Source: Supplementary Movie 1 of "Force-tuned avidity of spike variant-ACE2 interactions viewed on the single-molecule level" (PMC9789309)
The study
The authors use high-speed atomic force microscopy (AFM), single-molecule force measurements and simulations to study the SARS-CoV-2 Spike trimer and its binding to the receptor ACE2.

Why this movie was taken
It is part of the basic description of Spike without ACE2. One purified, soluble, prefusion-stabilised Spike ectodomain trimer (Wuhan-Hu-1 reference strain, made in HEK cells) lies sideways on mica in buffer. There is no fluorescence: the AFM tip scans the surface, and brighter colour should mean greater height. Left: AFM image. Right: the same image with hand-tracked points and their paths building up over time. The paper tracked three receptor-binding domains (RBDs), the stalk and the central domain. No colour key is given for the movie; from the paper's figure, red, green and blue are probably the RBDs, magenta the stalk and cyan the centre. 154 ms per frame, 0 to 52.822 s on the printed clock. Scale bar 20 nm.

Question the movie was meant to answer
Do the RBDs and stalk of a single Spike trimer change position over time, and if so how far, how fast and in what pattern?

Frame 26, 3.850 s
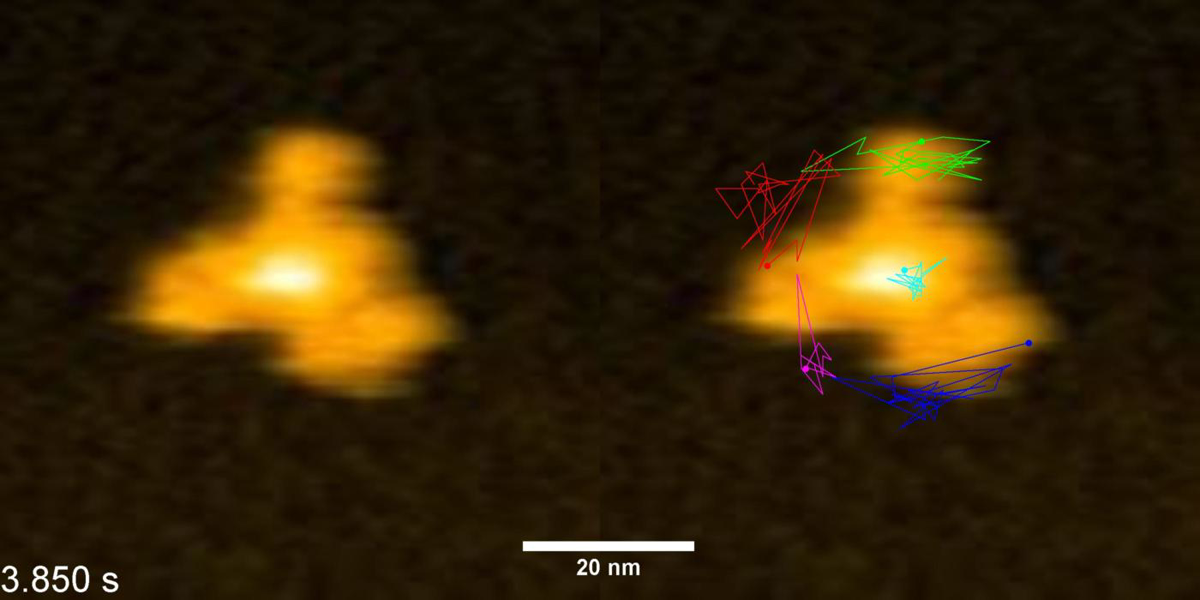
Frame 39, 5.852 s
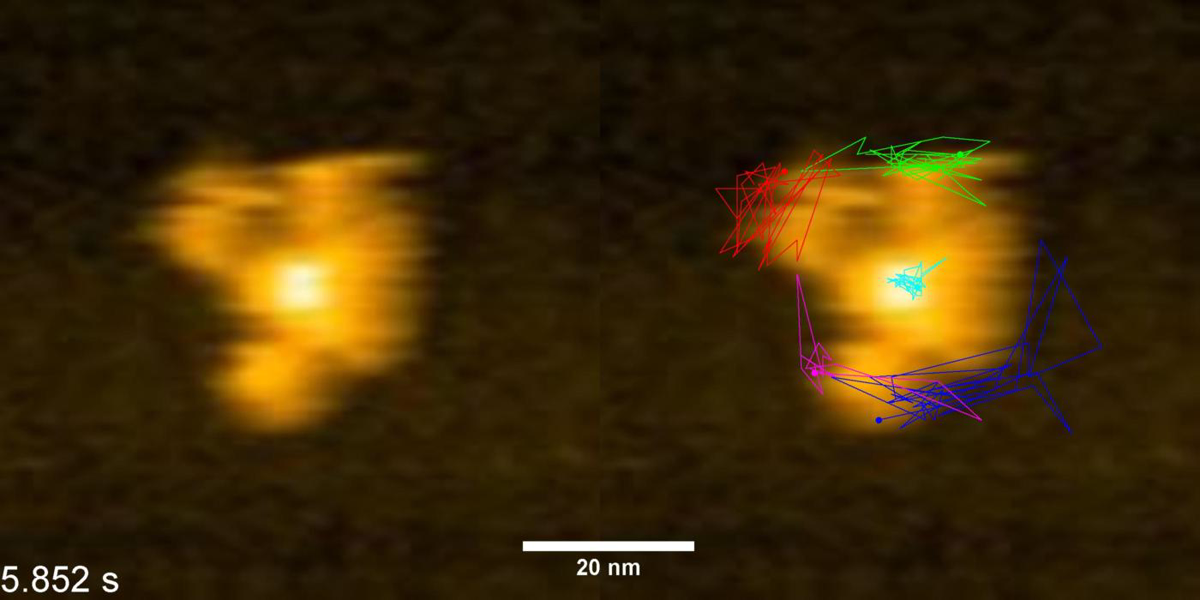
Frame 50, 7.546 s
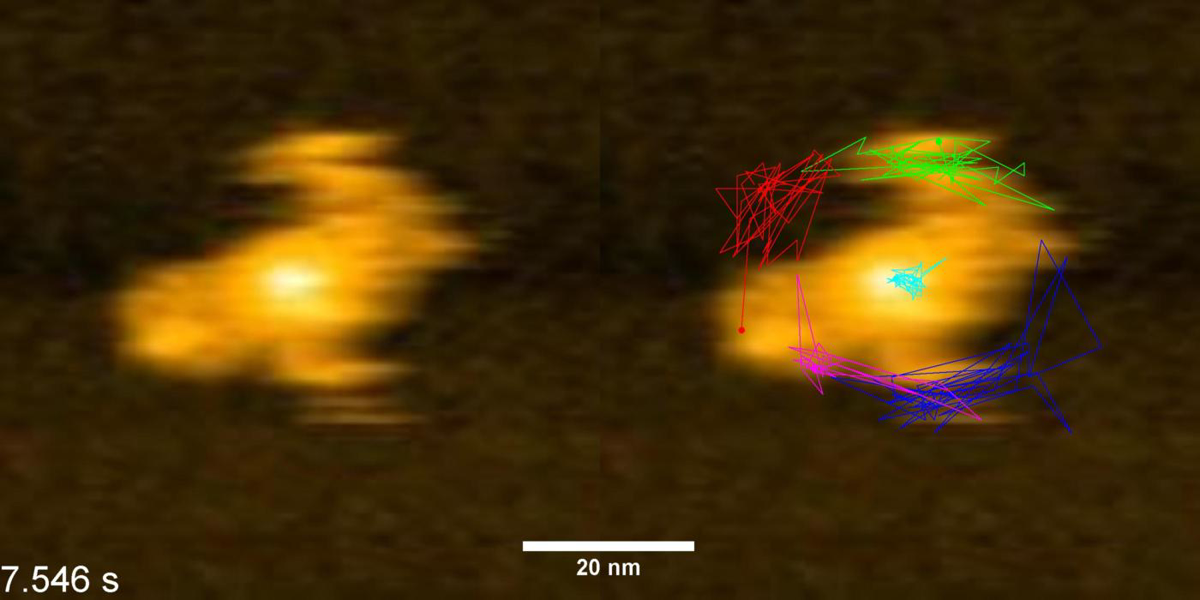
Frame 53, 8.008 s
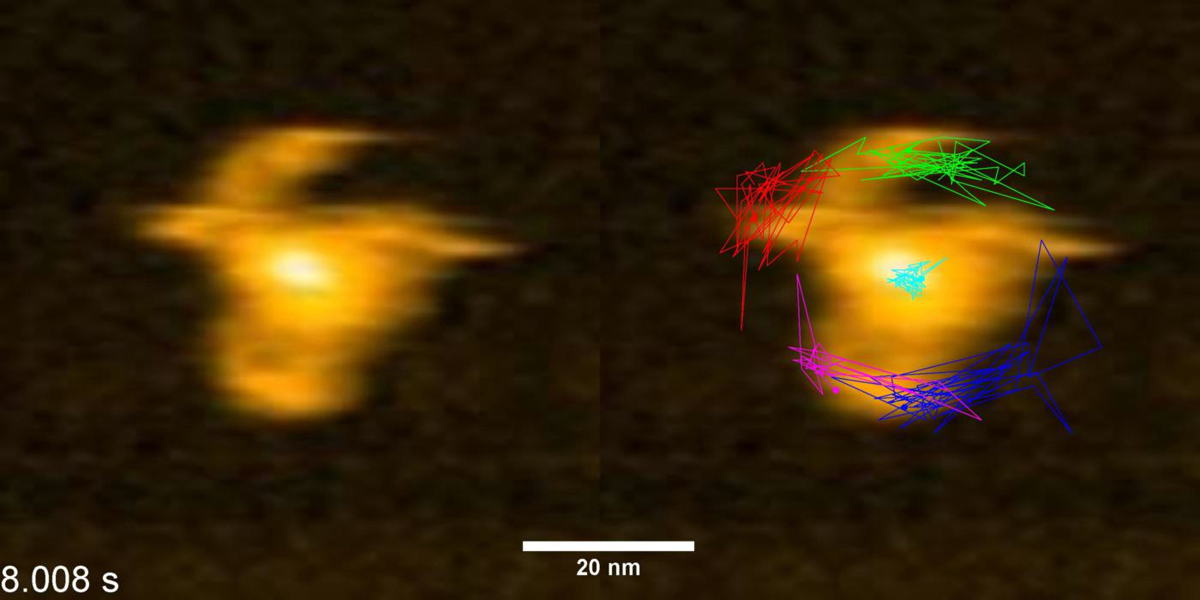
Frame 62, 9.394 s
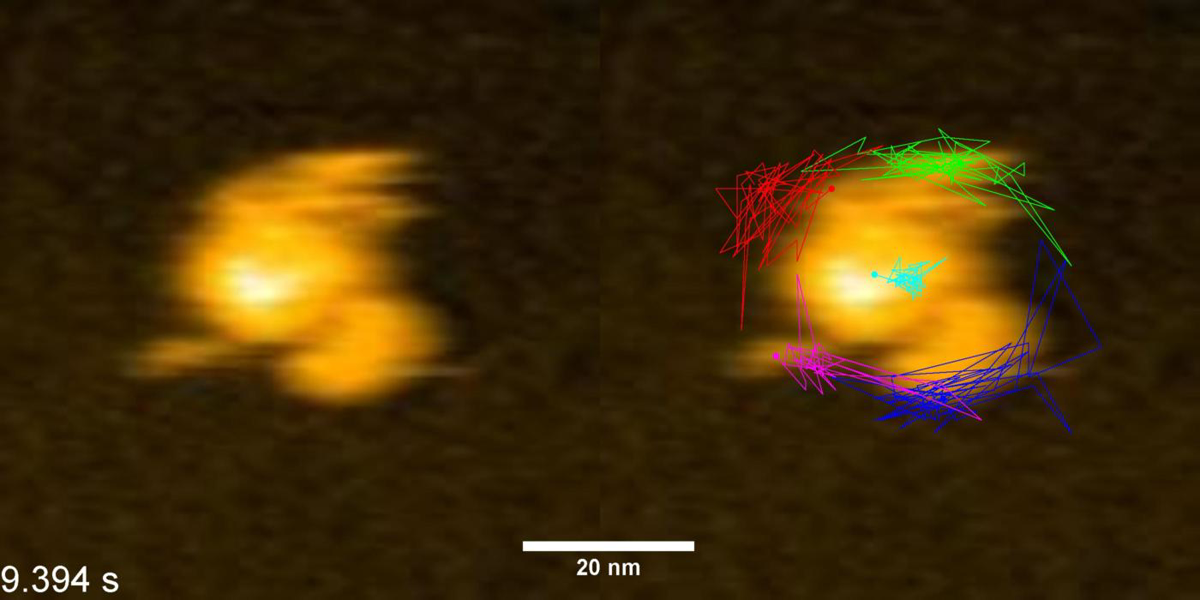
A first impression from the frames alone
The three-lobed pattern may turn about the core as a unit, which the sector-based tracks could hide. Seen: at 3.850 s three lobes sit roughly 120° apart. At 30.800 s three lobes again sit roughly evenly spaced, but by eye the whole pattern is offset by about 40–65° in the same sense. The notes used the nearly fixed core peak as evidence against whole-molecule turning. That excludes translation but not rotation about an axis through the core. Some apparent single-domain swings or identity swaps (5.852, 7.546, 39.732 s) could therefore be partly rigid rotation of a pseudo-threefold particle. Inference: the offset could equally be coincidental independent swings, because the lobes also move relative to one another.

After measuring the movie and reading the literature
Spike's arms mostly move separately, not together
In this one Spike trimer, when one arm jumped to a new side the other two stayed in place in 7 of 11 jumps, so turning of the whole molecule does not explain most large movements, although some smaller shared turning cannot be ruled out.

A Spike trimer lying on mica appears as a bright core with blurred lobes. The first reader saw a three-lobed outline at 3.85 s and again at 30.8 s, offset in one sense, and asked whether the particle turns as a unit.

The offset is there but uneven: 51, 27 and 76 degrees for the three lobes, and neither outline is evenly spaced. The best rotational match between the two frames is no better than a match to the mirror image and is not unusual among random pairs. The first outline is gone one frame later. With three-frame averages centred on the core, the pair does fit a turn of about 35 degrees well, so this pair alone does not settle the matter.

A fuller test uses every relocation of the third lobe between a lower and a right-hand seat. There are 11. In 7 of 11 the other two lobes turn by 15 degrees or less about a fixed centre, while a turn of 30 to 98 degrees added to control blocks is recovered in 87 to 90 percent. A rigid body cannot move one arm this far and leave two still. The other four, all before 25 s, fit better with an apparent turn of 29 to 53 degrees. About the core only 4 of 11 stay within 15 degrees. One of the 11, at frame 114, shows the same turn of 24 to 29 degrees with both centres and is the best candidate for real shared turning; most others change with the centre.

Hand-placed marks also share some motion, about 10 degrees per step against 19 to 34 for each arm, more than crowding alone predicts for some pairs. Identity-blind lobes show none between frames 183 and 294, where about 7 degrees would be visible; elsewhere that test is weak. Smaller or occasional common turning therefore remains open.

None of three other movies shows clear turning of the whole pattern, but the seat test was not run there.

The paper already describes arc-like movement of the RBDs and names possible core rotation and mica contacts as causes of asymmetry; its polar plots, step-size plots and models do not test common rotation. The N234Q figure has no resolved lobes to compare. Searches found no paper testing it.

Most large swings are thus separate lobe movements, as the paper says. The hopping of one lobe between two seats is a modest lead from one molecule; the domain's identity and the cause of the seats are untested.

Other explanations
1. Whole-trimer turning accounts for most large swings: about 5%. For: same-sense offsets; r=0.74-0.75 near -35 about the core. Against: 7 of 11 relocations without it, mirror control, unequal offsets.
2. Some shared turning in addition (occasional 25-50 deg turns, or about 10 deg per frame): about 45%, compatible with the best explanation. For: common part of mark steps 0.13 of variance, null 0.00 +/- 0.04, p=0.0005; excess over exclusion surrogates (green-red 0.30 against 0.12 +/- 0.08, p=0.007); one of 11 relocations, frame 114, gives +29 (fixed) and +24 (core), same sense as the third lobe, r 0.85 and 0.89; frames 327 to 332 match at -28 (fixed); some calm-segment lobe correlations (frames 256-294, lag 5, top-left 0.38 fixed, but 0.06 about the core). Against: of the other 3 non-still relocations, two change sign with the centre (+42/-57, +48/-70) and one is a poor fixed match (-53, r 0.28); frames 327 to 332 give +65 about the core; identity-blind steps r=-0.04 overall, though that test is insensitive outside frames 183-294; core orientation barely follows (rho 0.01, 0.11).
3. Crowding plus ordered manual tracking as main source of mark covariation: about 50%. For: surrogates give 0.07-0.25; near neighbours covary most. Against: surrogates fall short of several observed values.
4. Centre jitter, scan or stabiliser distortion as main source: about 15%. Results do depend on the centre; core peak jitters 2.1 by 1.4 nm, and stabiliser mode is not stated.

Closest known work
Nearest: PMC9789309 (source, opened). Same movie, arc-like motion of RBDs, core rotation named as possible. Left as new: a direct test, and the two-seat description of one lobe.
PMC13528683 (opened, passages): follow-up high-speed AFM of ten Spike variants; arc-like motion near 20 deg per frame, centre-normalised; passages read give speeds and distances, not joint angular motion.
PMC13324612 (opened, passages): cryo-EM of ACE2-bound Spike, cooperative RBD changes, with a check against 120 deg pose error; different motion, no time axis.
PMC7883093 (opened, passages): high-speed AFM of S1 adsorption on oxides; warns of scanning disturbance; no trimer arm dynamics.

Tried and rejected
Unwrapped threefold phase as turn counter: net +1.3 deg (fixed) but -306 (core), unreliable at about 22 deg rms steps. Whole-profile rotation at the three late changes: unstable, best +85, -2 and 0 (fixed), -170, +102 and +1 (core). Frame-by-frame cross-correlation recovers synthetic steps with median error 7 deg but correlation only 0.33-0.50, so it is coarse; block averages replaced it. Whole-movie lobe-window correlation misses common steps under about 10-14 deg. Magenta track is weak in 202 of 344 frames. Repeated frames: none. My earlier statement resting on three late changes was a selected subset; all 11 are now counted.

